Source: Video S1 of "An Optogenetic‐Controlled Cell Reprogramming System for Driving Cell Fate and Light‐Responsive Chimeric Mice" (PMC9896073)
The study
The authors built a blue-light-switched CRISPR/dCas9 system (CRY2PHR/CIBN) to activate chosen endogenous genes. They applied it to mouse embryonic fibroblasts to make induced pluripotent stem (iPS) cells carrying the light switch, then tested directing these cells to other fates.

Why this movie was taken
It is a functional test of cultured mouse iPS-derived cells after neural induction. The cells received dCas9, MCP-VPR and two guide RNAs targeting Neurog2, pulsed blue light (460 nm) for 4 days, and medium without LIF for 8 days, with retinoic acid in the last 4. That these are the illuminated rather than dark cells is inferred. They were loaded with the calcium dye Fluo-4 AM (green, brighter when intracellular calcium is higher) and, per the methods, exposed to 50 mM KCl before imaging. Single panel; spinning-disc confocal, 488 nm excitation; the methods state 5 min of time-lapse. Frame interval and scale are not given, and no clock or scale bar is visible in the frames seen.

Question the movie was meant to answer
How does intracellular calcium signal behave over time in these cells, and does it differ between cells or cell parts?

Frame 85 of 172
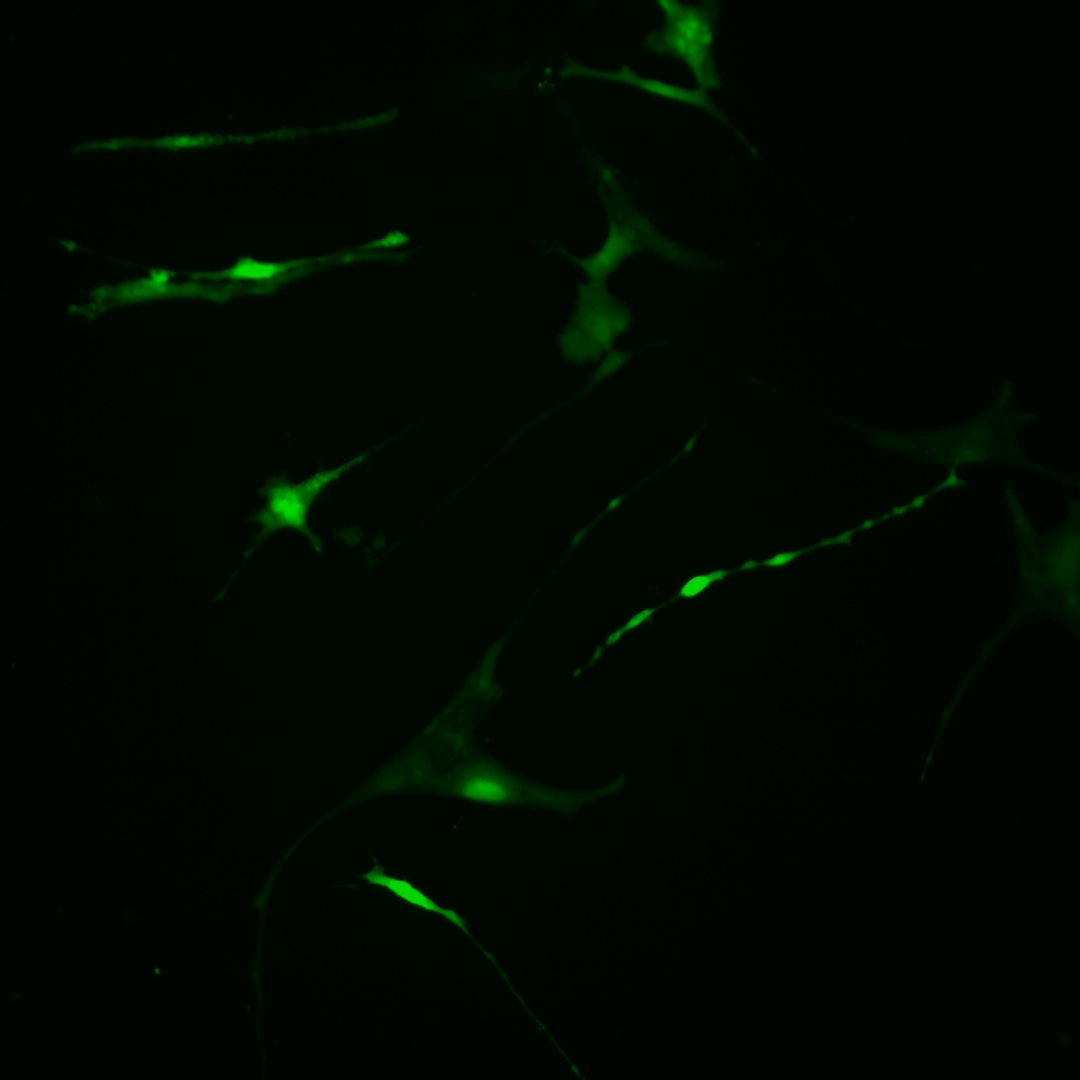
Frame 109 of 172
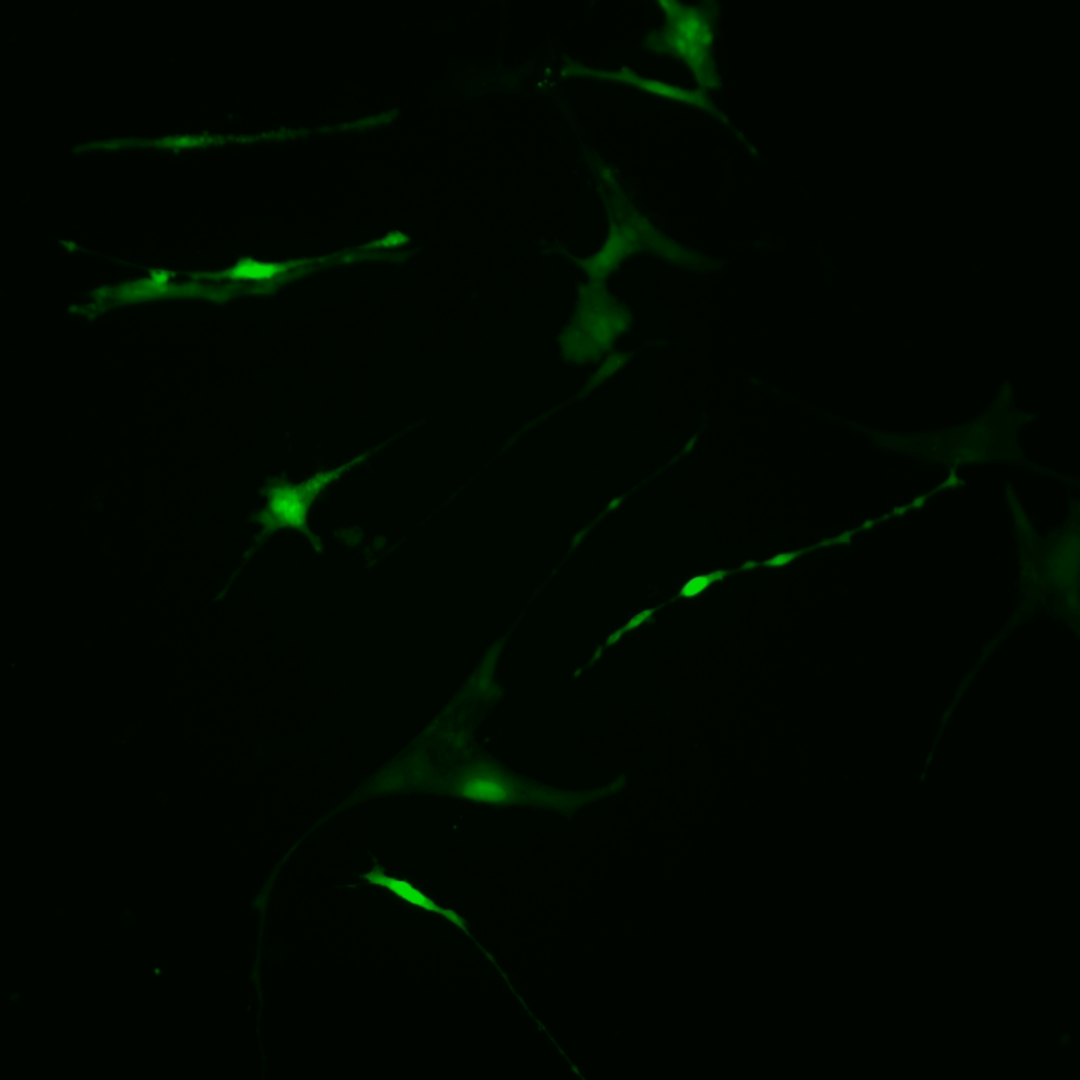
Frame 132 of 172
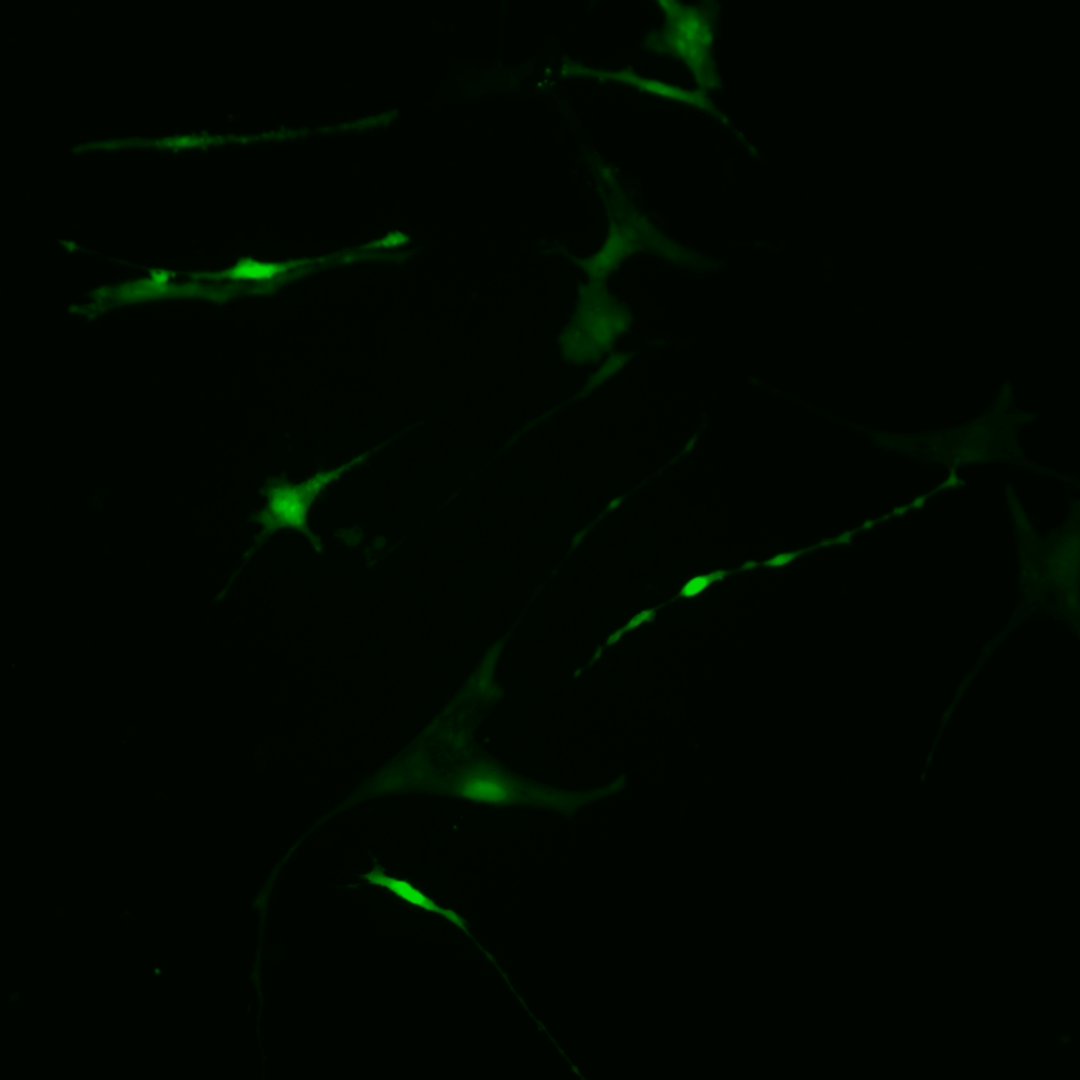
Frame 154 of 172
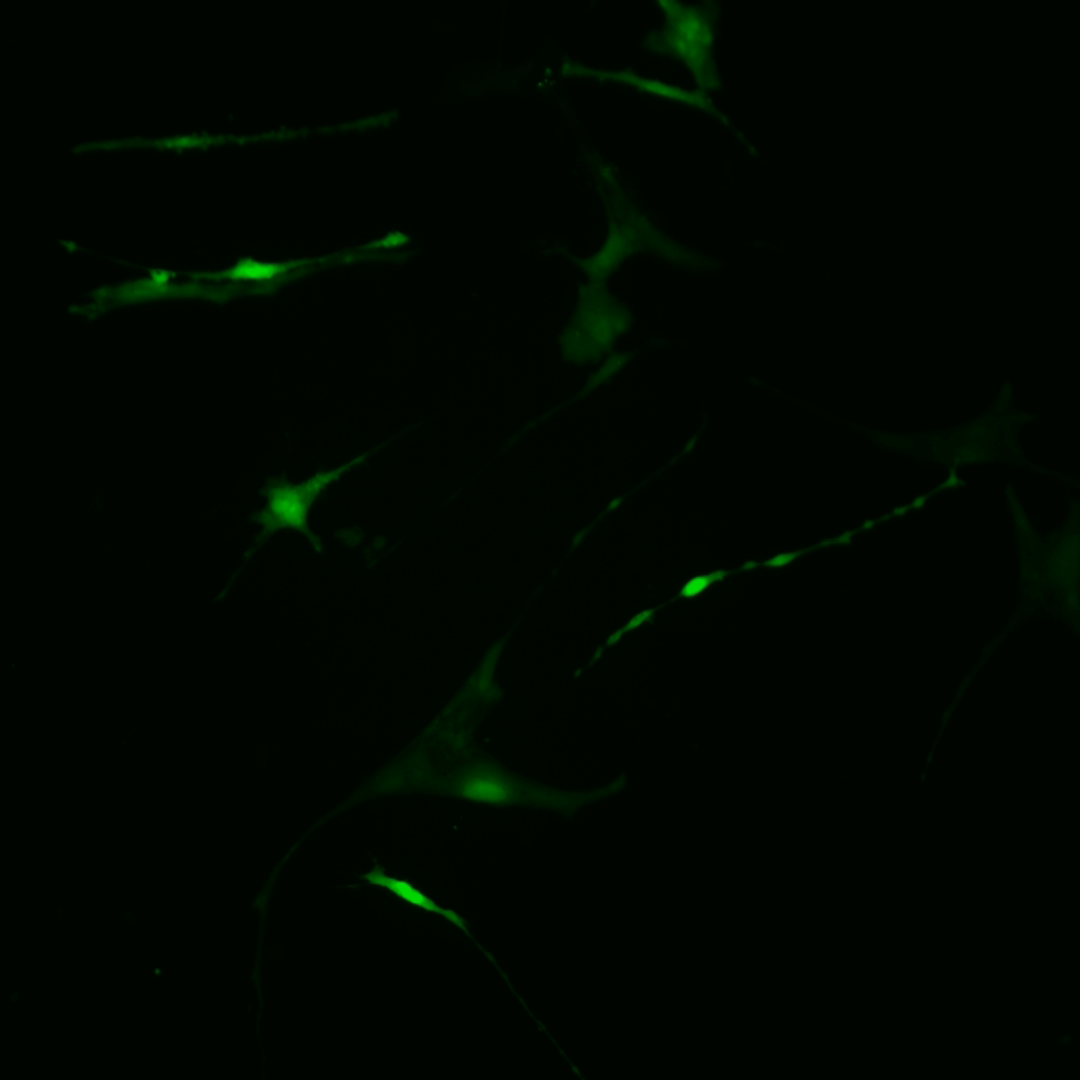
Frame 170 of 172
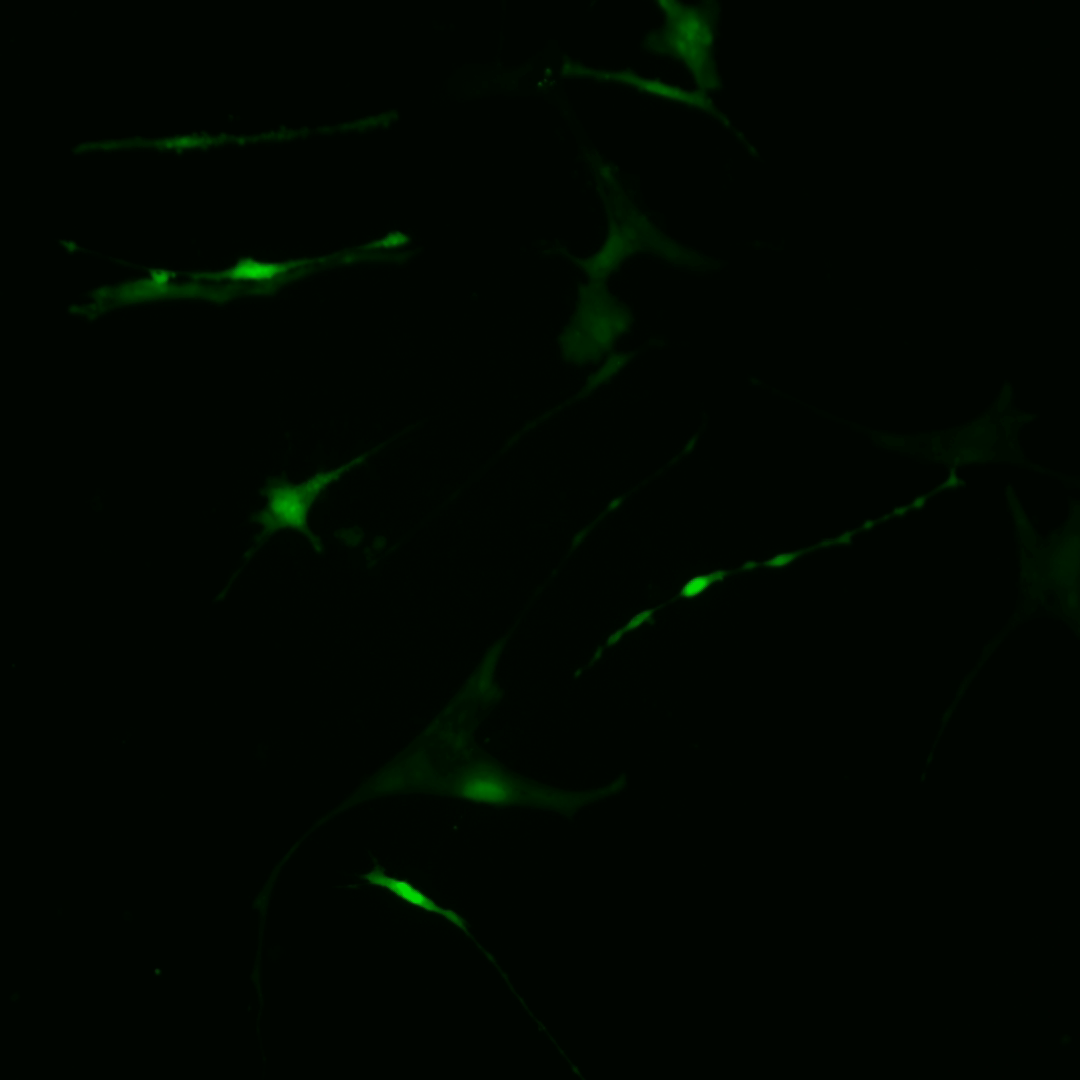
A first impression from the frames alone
One inconspicuous cell makes three slow, similar calcium transients while most somata are quiet. Seen across the frames in my notes: Fluo-4 peaks at frames 97, 125 and 161, the last two about 60% above floor, each back down within a few distinct images. The gaps are 28 and 36 frames, about 49 and 63 s if 172 frames span 5 min. Known: sustained high KCl tends to inactivate many voltage-gated calcium channels, so repeated recovery is not the simplest KCl response. Inference: store release with slow refilling, or intermittent channel opening. The cell may be a progenitor or glial-like cell rather than a neuron. With three events, a lengthening interval cannot be told from irregularity.

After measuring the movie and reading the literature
A faint flat cell gives three calcium pulses
In a dish of stem-cell-derived cells treated with potassium, one faint, flat cell brightened and recovered three times: a real calcium signal, but of a kind already well known in such cultures.

What cannot be tested comes first: this movie has no pre-KCl baseline, no drug, no calcium-free condition, no staining and no companion movie. The cause of the pulses and the identity of the cell are therefore open.

What is seen is sound. A faint, spread cell lies left of the bipolar cell's arm, beyond a cluster of bright puncta. Its Fluo-4 signal declines smoothly, then rises and recovers three times, peaking at frames 97, 125 and 161. The rises are about 50-75% above local floor, depending on the baseline method, so the first reader's 60% is fair. The file holds 72 distinct images; if they cover 5 minutes, each pulse lasts roughly 13 s and the gaps are about 49 and 63 s.

Artefacts do not explain it. All three rises fill the cell's own outline, the arm is unraised at all three peaks, and drift is at most about half a pixel. One blemish is a small arm rise at frame 128, during the second decay.

The comparison with other cells largely holds for brief events: 4 of 16 regions show a brief rise of at least 20%, and only this cell shows three. But at 10% the bipolar arm makes four and the right-hand cell two, and many somata show slow humps early in the movie. Repetition is not unique to this cell.

Store release with refilling is my best guess, at about even odds. Full recovery in nominal high potassium fits it, and the right part of the cell leads in two of three events; in the third the whole cell rises at once. Channel opening, or activity provoked by dye or light, could look the same; Fluo-4 itself caused spikes in one neuronal system. Arm flares precede all three pulses, but the timing is not better than chance: p = 0.48 for latency and 0.13-0.21 by circular shift.

The paper says only that differentiated cells showed significant calcium changes. Main Figures 1-5 and Supplementary S15 and S16 contain no calcium traces. The nearest result I opened is in NT2-derived neurons and astrocytes, with spontaneous events 63 and 93 s apart on average. What remains is one more unidentified cell showing a familiar behaviour, so interest is low.

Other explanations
1. Intermittent voltage-gated entry or calcium spikes, about 25%. For: KCl is present, 4 of 16 regions show brief rises of at least 20%. Against: silence before frame 97 and repeated recovery in nominal depolarisation; not excluded, because actual KCl during imaging is unknown.
2. Dye- or 488 nm light-induced activity, about 15%. For: Fluo-4 induced spikes in SCN neurons (PMC2835761); late onset. Against: other cells are active from the start. No control exists.
3. Signal passed from the bipolar cell, about 8%. For: arm flares precede all 3 flat-cell events by 10, 7 and 19 frames; the arm-to-flat correlation peaks at 0.65 with a lag of 4 images. Against: random-timing test p = 0.48; circular shift p = 0.13-0.21; dropping the first pair lowers the peak to 0.37. Not supported, not excluded.
4. Bleed from the arm or focus shift, about 2%. Against: arm unraised at 97, 125, 161. One overlap at 128 means the decay of event 2 is less clean.
5. Compression or duplicate frames, about 1%.

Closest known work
Nearest opened: PMC3342170. NT2 stem-cell-line neurons and astrocytes fire spontaneously, mean gaps 63 s and 93 s, astrocytes often regularly. Same: derived neural culture, gaps close to the 49 and 63 s inferred here. Differs: human NT2, identified cell types, no KCl. Left as new: only one more unidentified cell, in a mouse Neurog2-activated iPS culture, pulsing in nominal 50 mM KCl.
Opened: PMC3598966, review of spontaneous calcium waves and roughly 10 s spikes in neural differentiation; no KCl. PMC8534573, spontaneous oscillations in differentiating rat cochlear nucleus neural stem cells; other source, no KCl. PMC2835761, Fluo-4-induced spikes 5-60 s wide in SCN neurons; a dye-artefact precedent.
Abstract only: PMC10060658 (evoked oscillating transients in iPSC glia), PMC7711227 (limits of KCl depolarisation), PMC3893197 (slow oscillations in striatal neurons and astrocytes).
Could not be opened: PMC6742163 (precursor calcium events).

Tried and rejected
Rejected: bleed-through and focus shift; earlier events in the same cell; uniqueness of repetition.
Not supported: relay from the bipolar arm.
Not decidable: lengthening interval (two gaps), shrinking amplitude (depends on method), wave direction (2 of 3, 4 s sampling).
A coarser tile detector listed 48 brief clusters, but these include small mobile or blebbing spots and repeats of one cell, so it was replaced by the region count of a check.

